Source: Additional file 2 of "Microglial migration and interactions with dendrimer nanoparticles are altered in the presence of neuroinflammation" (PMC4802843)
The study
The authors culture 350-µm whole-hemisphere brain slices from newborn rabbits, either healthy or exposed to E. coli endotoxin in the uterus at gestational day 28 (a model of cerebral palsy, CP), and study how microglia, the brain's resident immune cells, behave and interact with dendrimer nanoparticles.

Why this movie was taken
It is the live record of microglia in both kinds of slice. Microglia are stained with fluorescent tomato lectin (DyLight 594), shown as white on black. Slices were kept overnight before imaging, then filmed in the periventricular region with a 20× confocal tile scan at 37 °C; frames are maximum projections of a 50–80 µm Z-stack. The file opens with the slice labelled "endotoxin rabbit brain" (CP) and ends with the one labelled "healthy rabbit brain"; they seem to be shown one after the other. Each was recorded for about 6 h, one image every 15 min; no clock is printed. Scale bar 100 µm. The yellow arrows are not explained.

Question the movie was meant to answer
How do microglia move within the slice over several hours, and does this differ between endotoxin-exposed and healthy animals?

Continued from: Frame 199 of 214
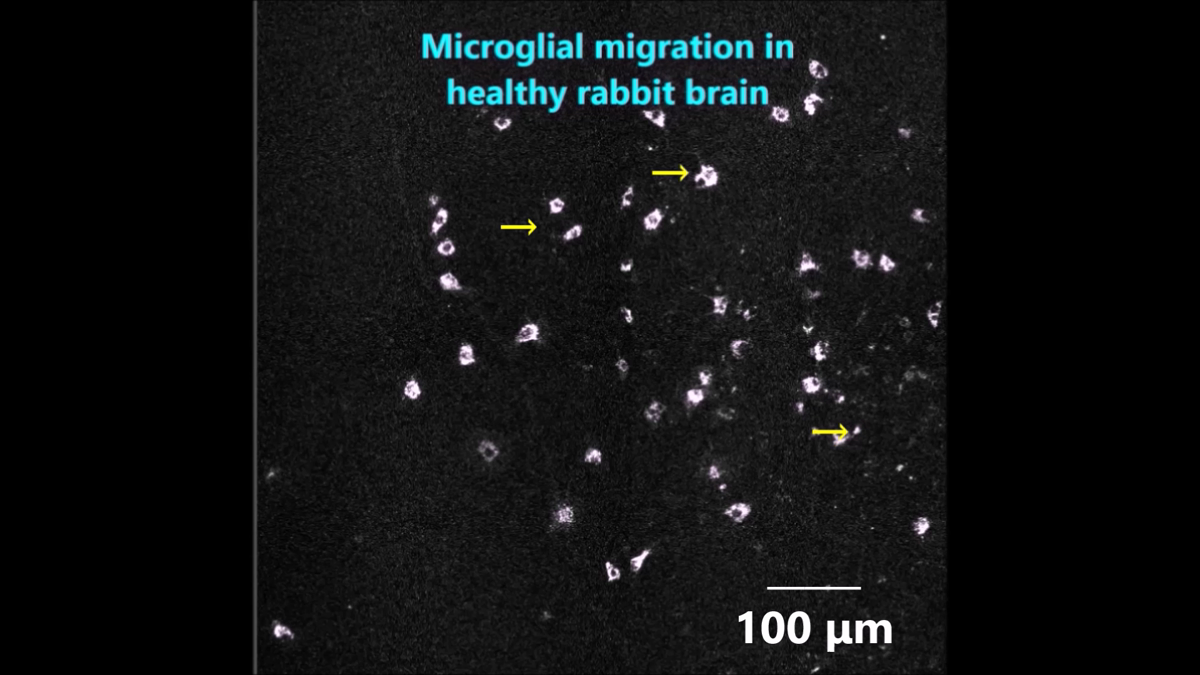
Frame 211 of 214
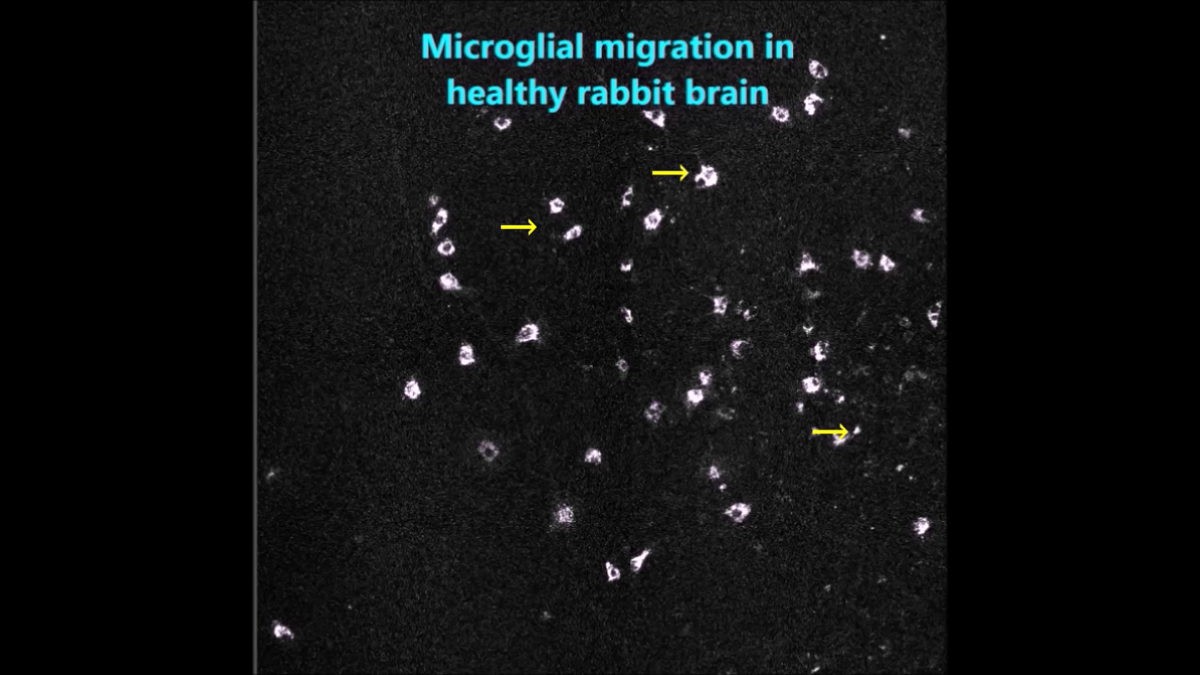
The healthy microglia show no movement at all in this interval, and that says nothing about their behaviour. Every soma, thin process and faint lectin speck stays identical, including the left-arrowed cell beside its neighbour and the chain at the left, which were among the most mobile just before. Living cells would not all freeze at once; the last image is simply being held.

The healthy recording therefore ends with its twenty-fourth image, about 5.75 h after its first, against 25 images and 6 h for the exposed slice, so the two can be compared over nearly equal times.

Overall, microglia in both slices crawl in bursts, with soma advance, late rear release and little shared heading. In these two fields they are about equally quiet for the first 2 to 3 h; afterwards the healthy cells speed up while the exposed cells hardly change. Watching one field from each does not settle whether endotoxin exposure is the cause; that needs tracked cells from several animals.

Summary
Microglia reach new places by extending a leading process, gripping the tissue, pulling the cell body forward and releasing the rear late. The force probably comes from actin and myosin, which lectin does not show. Both newborn slices start with mostly compact, amoeboid cells, so shape alone does not separate them.

In the endotoxin slice (frames 1 to 108, 25 images, 6 h), most cells reshape in place for the first 1.5 h. By about 3 to 5 h more of them crawl 20 to 45 µm in bursts, and two stop at the narrow unlabelled band. One runs about 60 µm in the last hour, while the arrowed cells shift less than a body width within any stretch.

In the healthy slice (from frame 109, 24 images, about 5.75 h), few cells travel for the first 2.25 h. From roughly 2.5 h onward motility rises, and many cells move 30 to 80 µm, some covering 40 to 50 µm between two images, while others stay put. Contacts form and dissolve, and headings differ. The last frames repeat one held image. Times assume one image per 15 min.

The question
Microglia in both slices move in intermittent bursts, in varied directions, alternating between reshaping in place and translocating the cell body. The movie shows this clearly (frames 57 to 104 and 139 to 199). It answers the comparison partly. In the first 2 to 3 h, tracked cells in the two slices shift similarly, about 2 to 3 µm per 15 min. In the second half the healthy cells average about 5 µm and the exposed cells still about 3 µm, and steps above 10 µm are about three times as frequent in the healthy slice (roughly 14% against 4 to 5%). So these healthy cells make more and longer journeys, but only late. This suggests lower motility after endotoxin. However, some exposed cells travel far, small steps include outline jitter, and automatic linking can err among crowded cells. One field per condition, in possibly different locations, cannot establish a group difference without tracking across several animals.

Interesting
First, healthy microglia become more mobile after about 2.5 h, while the exposed cells do not (frames 139 to 169). Small bright specks multiply on the right of the same field over this period, perhaps cell fragments, so local damage, imaging, warming or slicing injury may be driving the cells. The rise also occurs on the left, where specks do not increase, so damage is not the only explanation. I am confident of the change, unsure of its cause. Testing would vary illumination and recovery time, add a death marker, and track speed against time.

Second, some healthy microglia line up near the end, most clearly the chain at the far left (frames 199 and 211). A faint, thin lectin-labelled line runs within about 25 µm of it, and an arrowed cell first appeared on that line. Tomato lectin labels vessels well in rodent brain sections (PMC8584019), so it may be a small vessel, though a fibre is possible. Yet the arrowed cell left the line and the cell joining the chain did not follow it, so confidence in guidance is low. Co-staining for endothelium and axons, with comparison to randomised positions, would test it.

Third, two exposed microglia reach the narrow band and their cell bodies do not cross during the recording (frames 87 to 104), although one sends a process into the gap, apparently to the far side, and another cell that reached the band's margin earlier withdrew. The gap may lack adhesive substrate or be a ventricular or tissue cleft. Few cells are involved. Laminin and ependymal staining, with longer tracking in depth, would help.

